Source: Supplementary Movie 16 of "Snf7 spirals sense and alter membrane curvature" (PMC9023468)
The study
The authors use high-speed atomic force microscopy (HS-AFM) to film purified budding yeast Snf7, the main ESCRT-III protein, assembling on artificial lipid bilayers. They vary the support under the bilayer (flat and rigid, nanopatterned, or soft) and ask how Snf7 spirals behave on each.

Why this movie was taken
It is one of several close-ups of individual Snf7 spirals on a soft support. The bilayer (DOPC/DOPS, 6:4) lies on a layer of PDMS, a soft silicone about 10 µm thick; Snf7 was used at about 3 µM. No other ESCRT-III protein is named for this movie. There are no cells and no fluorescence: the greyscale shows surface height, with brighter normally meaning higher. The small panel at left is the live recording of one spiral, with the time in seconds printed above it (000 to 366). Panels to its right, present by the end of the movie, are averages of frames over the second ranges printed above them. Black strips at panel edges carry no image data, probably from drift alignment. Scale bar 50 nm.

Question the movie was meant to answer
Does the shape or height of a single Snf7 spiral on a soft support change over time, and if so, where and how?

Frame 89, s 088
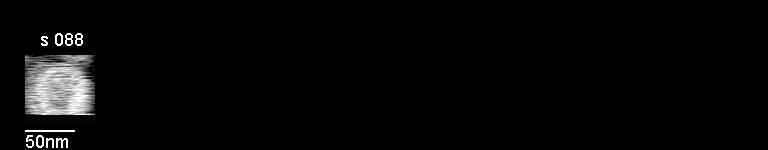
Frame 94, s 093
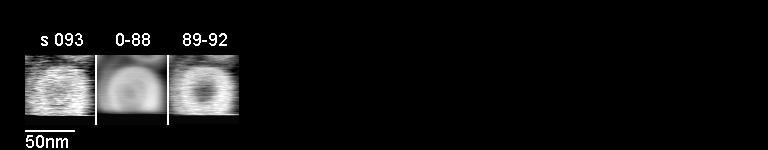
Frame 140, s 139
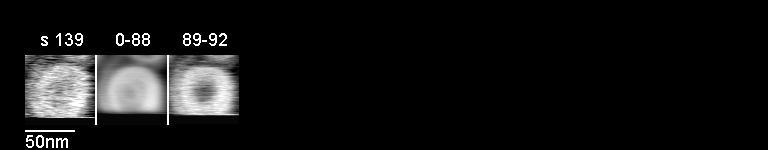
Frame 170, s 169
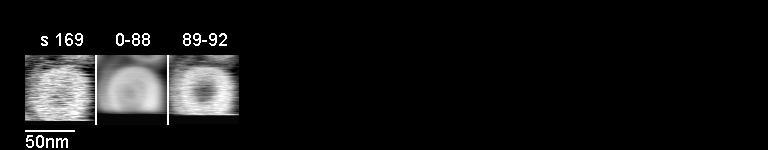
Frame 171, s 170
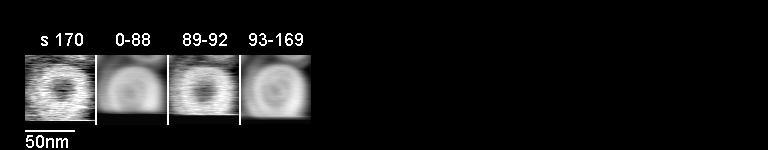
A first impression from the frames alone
The centre of one Snf7 spiral switches reversibly between a nearly level and a lowered shape, four times. Seen: a pit roughly 20 nm wide is present at 89-92, 170-197, 273-280 and 335-336 s and absent otherwise; each switch takes about one scan (1 s) or less and the outer edge stays about 55 nm across. The averages before and after each drop show an inner ring that the low-state averages lack. Known: Snf7 spirals are proposed to store elastic energy, and in cells ESCRT-III shapes membrane that bends away from its Snf7-coated face, which here would be downward into the PDMS. Inference: the innermost turn and its membrane are bistable and snap together, in the direction needed for budding. Repeated full recovery is the unusual part, because buckling models are usually drawn as one-way. The membrane itself is not seen to bend, and the tip could be the trigger.

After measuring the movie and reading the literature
Snf7 spiral centre flips down and back
The middle of one flat Snf7 protein spiral on a soft support drops and fully recovers four times during one recording, which is what the authors themselves report and plot.

The finding is real, and it is the authors' own result. In this one spiral the centre has two heights and nothing in between: over 367 scans, centre-minus-rim grey is -23 +/- 8 in 325 frames and -107 +/- 11 in 42, without overlap. The 42 are exactly the four intervals the first reader listed. Four of four drops recover fully. Eight of eight switches are complete between one frame and the next, and none catches the pit half-formed. Rim and surroundings barely change, so contrast scaling does not explain it. The pit is 18-19 nm wide; the outer edge is roughly, not strictly, constant.

Is it buckling? Three tests are missing or failed. There is no force or tip test. There is no height profile for this movie. And my mica control did not settle the matter: one spiral showed no switch but wandered widely, and five further tracks slid off their targets, two of them favouring two levels. That buckling is absent on mica therefore rests on the authors' statement.

What is available leans towards a displaced inner turn. The same profile returns within one scan, four times of four, and a central drop appears in four of four other soft-support close-ups, which were chosen to show it. Repeated full recovery appears in none of those four. Against bending of the membrane itself, the pit floor here is never below the darkest surface outside, and only Movie 17, with Vps2/Vps24, is clearly below. An ordinary open hub, whose usual radius on PDMS matches this pit (Fig. 7b), remains possible; the paper also describes stacked or protruding inner rings that collapse on PDMS (Fig. 6). Filament content, membrane shape and driving force are untested here.

The source paper states that the innermost ring reversibly buckles, cites this movie, plots all four episodes in Fig. 8e, and uses the reversal to argue against degradation. Nothing in the finding as written goes beyond that. The nearest other papers opened are a simulation where an imposed filament change drives the buckle (PMC6806514) and a report that human CHMP4B alone does not buckle liposomes (PMC7260177).

One number is left over: this spiral is flat for 89% of the record, which at equilibrium would favour flat by about 2 kBT. But the other four close-ups mostly stay low after dropping, the tip may bias the balance, and the Fig. 8e time bar disagrees with the movie clock about fourfold. It is a question for the raw data, not a result.

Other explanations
(1) Material leaves and returns, or a small central ring shifts or lies on top, and the low state is an ordinary open hub on bilayer: about 20%. For: the floor is not below the darkest outside surface in 4 of 4 events, and the pit radius (about 9 nm) equals the usual open hub on PDMS (Fig. 7b); the paper itself reports stacked or protruding inner rings that collapse towards the plane on PDMS (Fig. 6e, g), and in Movies 14 and 15 the centre starts above its surroundings. Against: 4 of 4 recoveries of the same profile, each within one frame. (2) Tip-triggered or tip-held: about 12% as sole cause. For: soft support, continuous scanning, no force series found. Against, weakly: low states last 2 to 28 consecutive scans and 0 of 8 switches occur part-way through the pit; the full scan field is unknown. (3) Contrast, flattening, alignment or splicing artefact: about 3%. The per-frame median subtraction (Supplementary Fig. 7) could explain the small rim and outside shifts but not a local change this large.

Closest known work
PMC9023468 (source, opened): the same spiral, same four events, same reading; only dwell and occupancy numbers are left over. PMC6806514 (passages opened): simulation in which an imposed flat-to-tilted filament change buckles the membrane away from the cytoplasm, while tension alone gives only a shallow buckle; same direction, but imposed, not spontaneous flickering. PMC7260177 (passages opened): human CHMP4B spirals flatten liposomes without buckling; different protein and support. PMC9612822, PMC11919738 (search abstracts only): staged-polymer modelling and Vipp1 spiral-to-ring assembly; the abstracts shown mention no reversible switching.

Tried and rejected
Brightness change, saturation and duplicated frames: rejected, except a 20-frame freeze at the end. Half-switched pits to time the flip: 0 of 8, so flip time is bounded only by about one frame. Pit floor below its surroundings: not found here; clear only in Movie 17. Mica control: one radially tracked spiral gave a single-Gaussian fit (153 against 163) and an injected step reversed this (329 against 245), but its trace wandered over a range (1.66) larger than the switch size (1.35) and rose by about half that size near frame 106. Five further template tracks (one on that same spiral) were unusable: crops show tracks sliding to other objects; 2 of 5 favoured two levels by BIC (434 to 394; 452 to 449), 4 of 5 had persistent down-steps above 1, and on the re-tracked large spiral the injected step did not change the BIC preference. So I cannot confirm absence on mica; that rests on the authors' statement. A first script failed on an import.

